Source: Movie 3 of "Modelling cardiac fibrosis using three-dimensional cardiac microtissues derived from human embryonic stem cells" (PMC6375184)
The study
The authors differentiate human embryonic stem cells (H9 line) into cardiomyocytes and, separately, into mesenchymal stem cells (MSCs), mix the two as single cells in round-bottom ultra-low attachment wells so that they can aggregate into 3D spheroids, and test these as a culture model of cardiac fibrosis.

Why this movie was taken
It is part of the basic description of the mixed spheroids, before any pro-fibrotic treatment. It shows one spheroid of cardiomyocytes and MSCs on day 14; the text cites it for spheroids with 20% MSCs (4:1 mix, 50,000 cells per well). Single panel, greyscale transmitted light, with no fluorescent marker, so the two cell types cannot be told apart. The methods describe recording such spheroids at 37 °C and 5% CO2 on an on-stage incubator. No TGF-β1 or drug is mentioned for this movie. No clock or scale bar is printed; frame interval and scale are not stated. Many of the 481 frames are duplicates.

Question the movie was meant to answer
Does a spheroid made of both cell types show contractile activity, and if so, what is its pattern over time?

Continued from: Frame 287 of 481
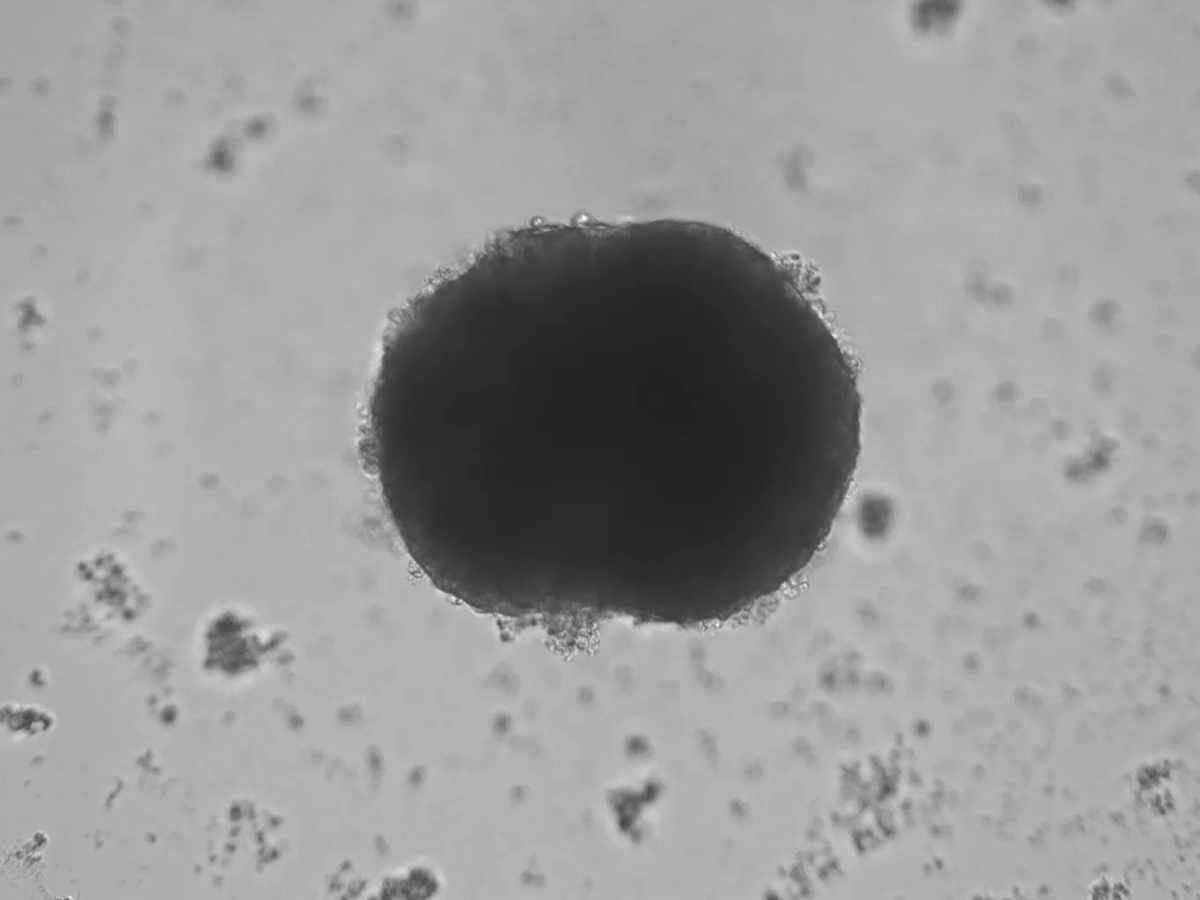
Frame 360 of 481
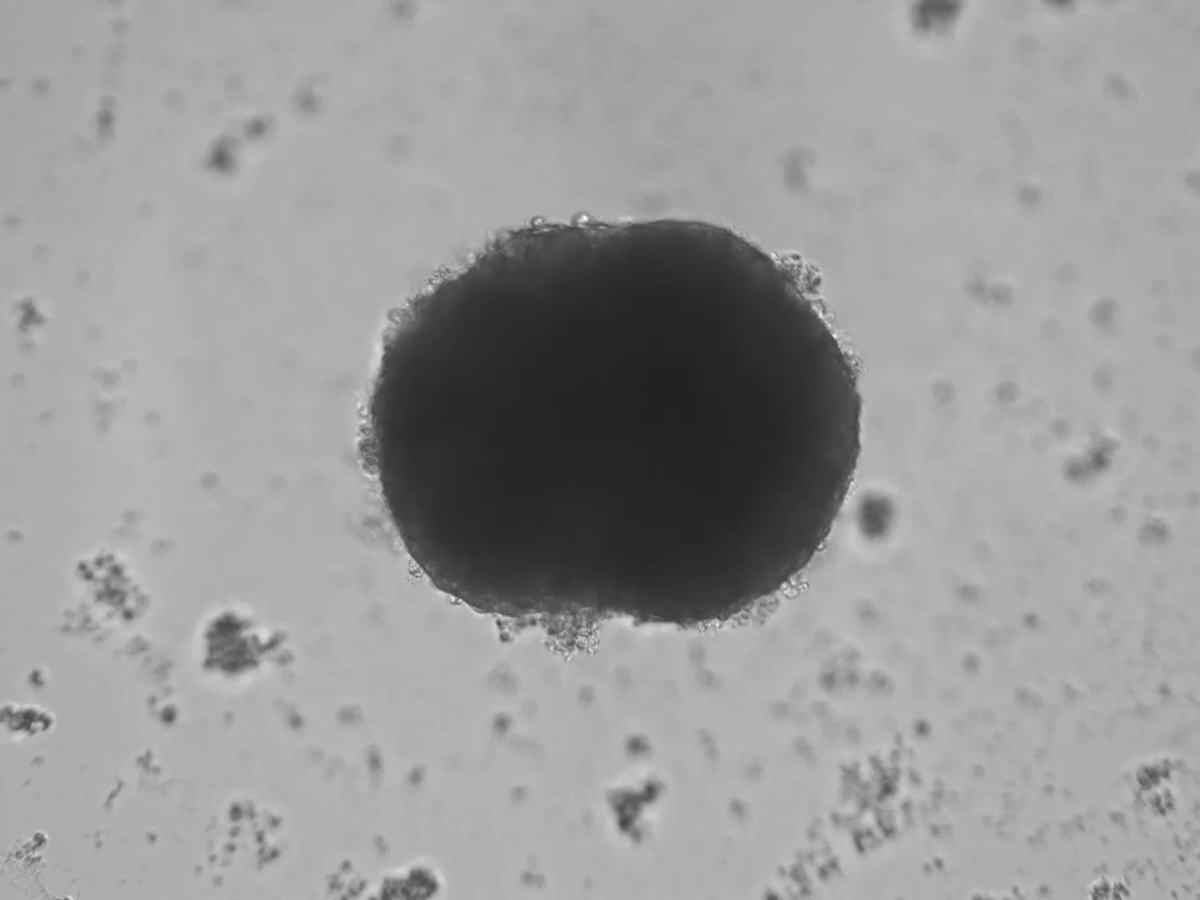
The microtissue contracts as a pair once more in this interval and is just starting the next contraction as it ends. The pair runs from about 305 to 315, with twitch peaks near 308 and 313, some 55 frames after the one before, and is followed by more than forty frames of rest. At 360 the top-edge cells and underside clump have left their resting place by a trace, about 0.1% of the spheroid's width, in the same opposite directions as in earlier twitches; the frame before is still at rest. The cardiomyocytes have probably just been excited again, on schedule.

In every pair so far the rim has not started to move everywhere at once. The underside leads and the shoulder of the less mobile lobe follows by about one frame. That could be excitation spreading from a pacemaker region nearer the underside, or simply force taking time to reach a passive, less stiffly attached part; rim motion alone cannot separate the two.

The attached cells stayed on and the two possible lobes neither merged nor separated, so the tissue behaves as one stable elastic body. The rhythm is regular in frames: grouped pairs separated by long rests.

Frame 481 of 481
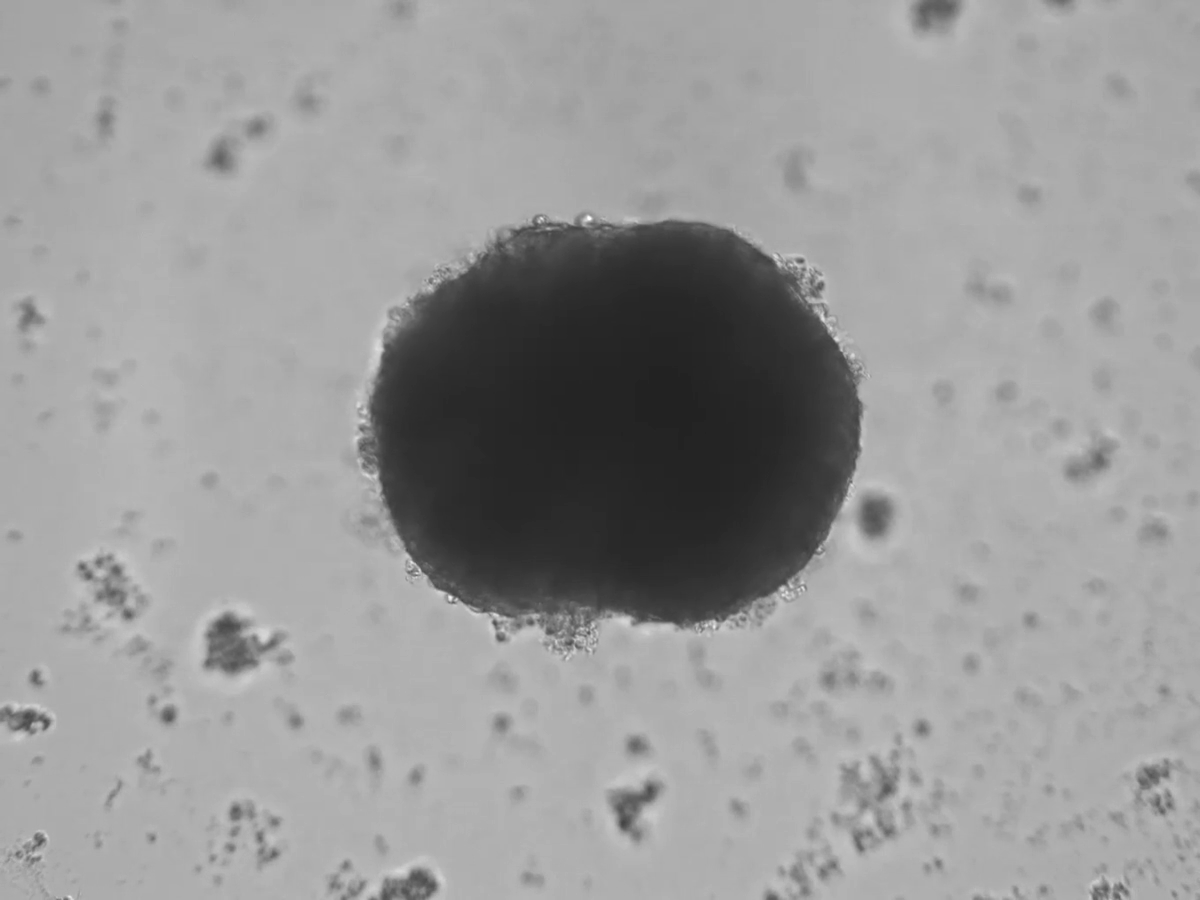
The microtissue is contracting as the recording ends. At 481 its cardiomyocytes are in the second twitch of a pair: cells on the top edge have slipped one way and the underside clump the other, by about 1% of the spheroid's width, after a first peak near 476 and partial recoil at 479. Two complete pairs come before it in this interval, at about 361-372 and 417-428, so 425 was also caught within a pair. Loose clumps in the well stay fixed.

The pairs now start about 56 frames apart, compared with 53-54 at the beginning, and each lasts slightly longer. The cardiomyocytes' pacemaking may be slowing a little, for example through cooling or metabolic change, although drift in the camera's timing would stretch both intervals in the same way. The size of the first twitch has not fallen, so contractile strength appears preserved.

The same deformation, with the same direction at each edge, suggests that excitation repeatedly engages a similar arrangement of contractile cells, probably coupled by gap junctions. So the mixed spheroid contracts spontaneously, reversibly and with a regular but grouped rhythm. Without a frame interval there is no beat rate, and this movie alone cannot show what the MSCs contribute.

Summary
The mixed cardiomyocyte-MSC microtissue works as a small, spontaneously active muscle. Presumably its cardiomyocytes depolarise, calcium rises and sarcomeres shorten, then calcium clearance and elastic matrix restore the shape; only the movement is visible. The tissue rests until frame 32, starts to move at 33, twitches to a peak at 35-36, recoils only about halfway by 39 over most of the rim, twitches again to a smaller peak at 42, snaps back at 43-44 and creeps to rest over about ten more frames. Each twitch turns the rim by a little under one degree, shifting surface cells by up to about 1.5% of the spheroid's width on one lobe and about 0.3% on the far flank of the other. The outline lengthens by about 0.5% rather than shrinking. Loose clumps stay still.

This pair is the repeating unit. Pairs begin near frames 33, 86, 140, 193, 249, 304, 360, 417 and 473, separated by rests of more than forty frames. Frames 225 and 287 fall in rests, 154 in the tail of a relaxation, 360 at the first movement of a new pair, and 481 in the second twitch of the last. The resting shape is unchanged apart from a drift shared with the loose clumps and a slight shift of the underside clump, so each contraction is reversed.

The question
Yes, this spheroid contracts spontaneously, and the movie answers that clearly. The temporal pattern is also clear in frame units: nine pairs of twitches, starting every 53-56 frames, the last cut off by the end of the movie. Activity occupies about one-fifth of each cycle. The rhythm is regular but grouped, not evenly spaced single beats. The answer is partial in other respects. Without a frame interval there is no beat rate. The same recording, with the same cells and the same beats, is also supplied as the paper's Movie 4, labelled as a TGF-β1-treated spheroid, so it is uncertain whether this spheroid was untreated, and the two files cannot be compared as control and treatment. The companion cardiomyocyte-only spheroid (Movie 2) beats singly and evenly every 9-10 frames, but at so few frames per beat a close second twitch would be hard to resolve; it does not show that the MSCs cause the doublet.

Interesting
First, the cardiomyocytes contract in doublets, the second twitch smaller and starting before the first has relaxed. Human embryonic stem cell-derived engineered heart tissue has been reported to beat regularly at 40-70 beats per minute (PMC3197640), so grouping is not inevitable. One pacemaker beat may trigger an early second beat, through an afterdepolarisation or re-entry; in rodent cultures, more than about 10% human MSCs slowed conduction and favoured re-entry (PMC4959759). Alternatively, two regions may fire in turn, though both lobes move in both twitches. The doublet is clear; its cause is not. Fast voltage and calcium imaging, with gap-junction block, would separate these.

Second, the interval lengthens from 53-54 to about 56 frames, more than the reading error, and the pairs last slightly longer too. Pacemaking could be slowing through cooling, illumination or metabolic change, but drift in capture timing would look the same, so confidence in a biological cause is low. Longer timestamped recordings at controlled temperature and different light doses would test it.

Third, the tissue turns and deforms unevenly, and the underside starts about one frame before the shoulder of the less mobile lobe in every complete pair. Contractile cells may be unevenly arranged, with excitation starting nearer the underside, or one active region may swing a passive remainder. The motion is well supported, its origin is not. Whole-spheroid motion mapping, followed by sarcomere, MSC and collagen staining in the same spheroid, would distinguish these and show whether MSC-rich regions are passive.

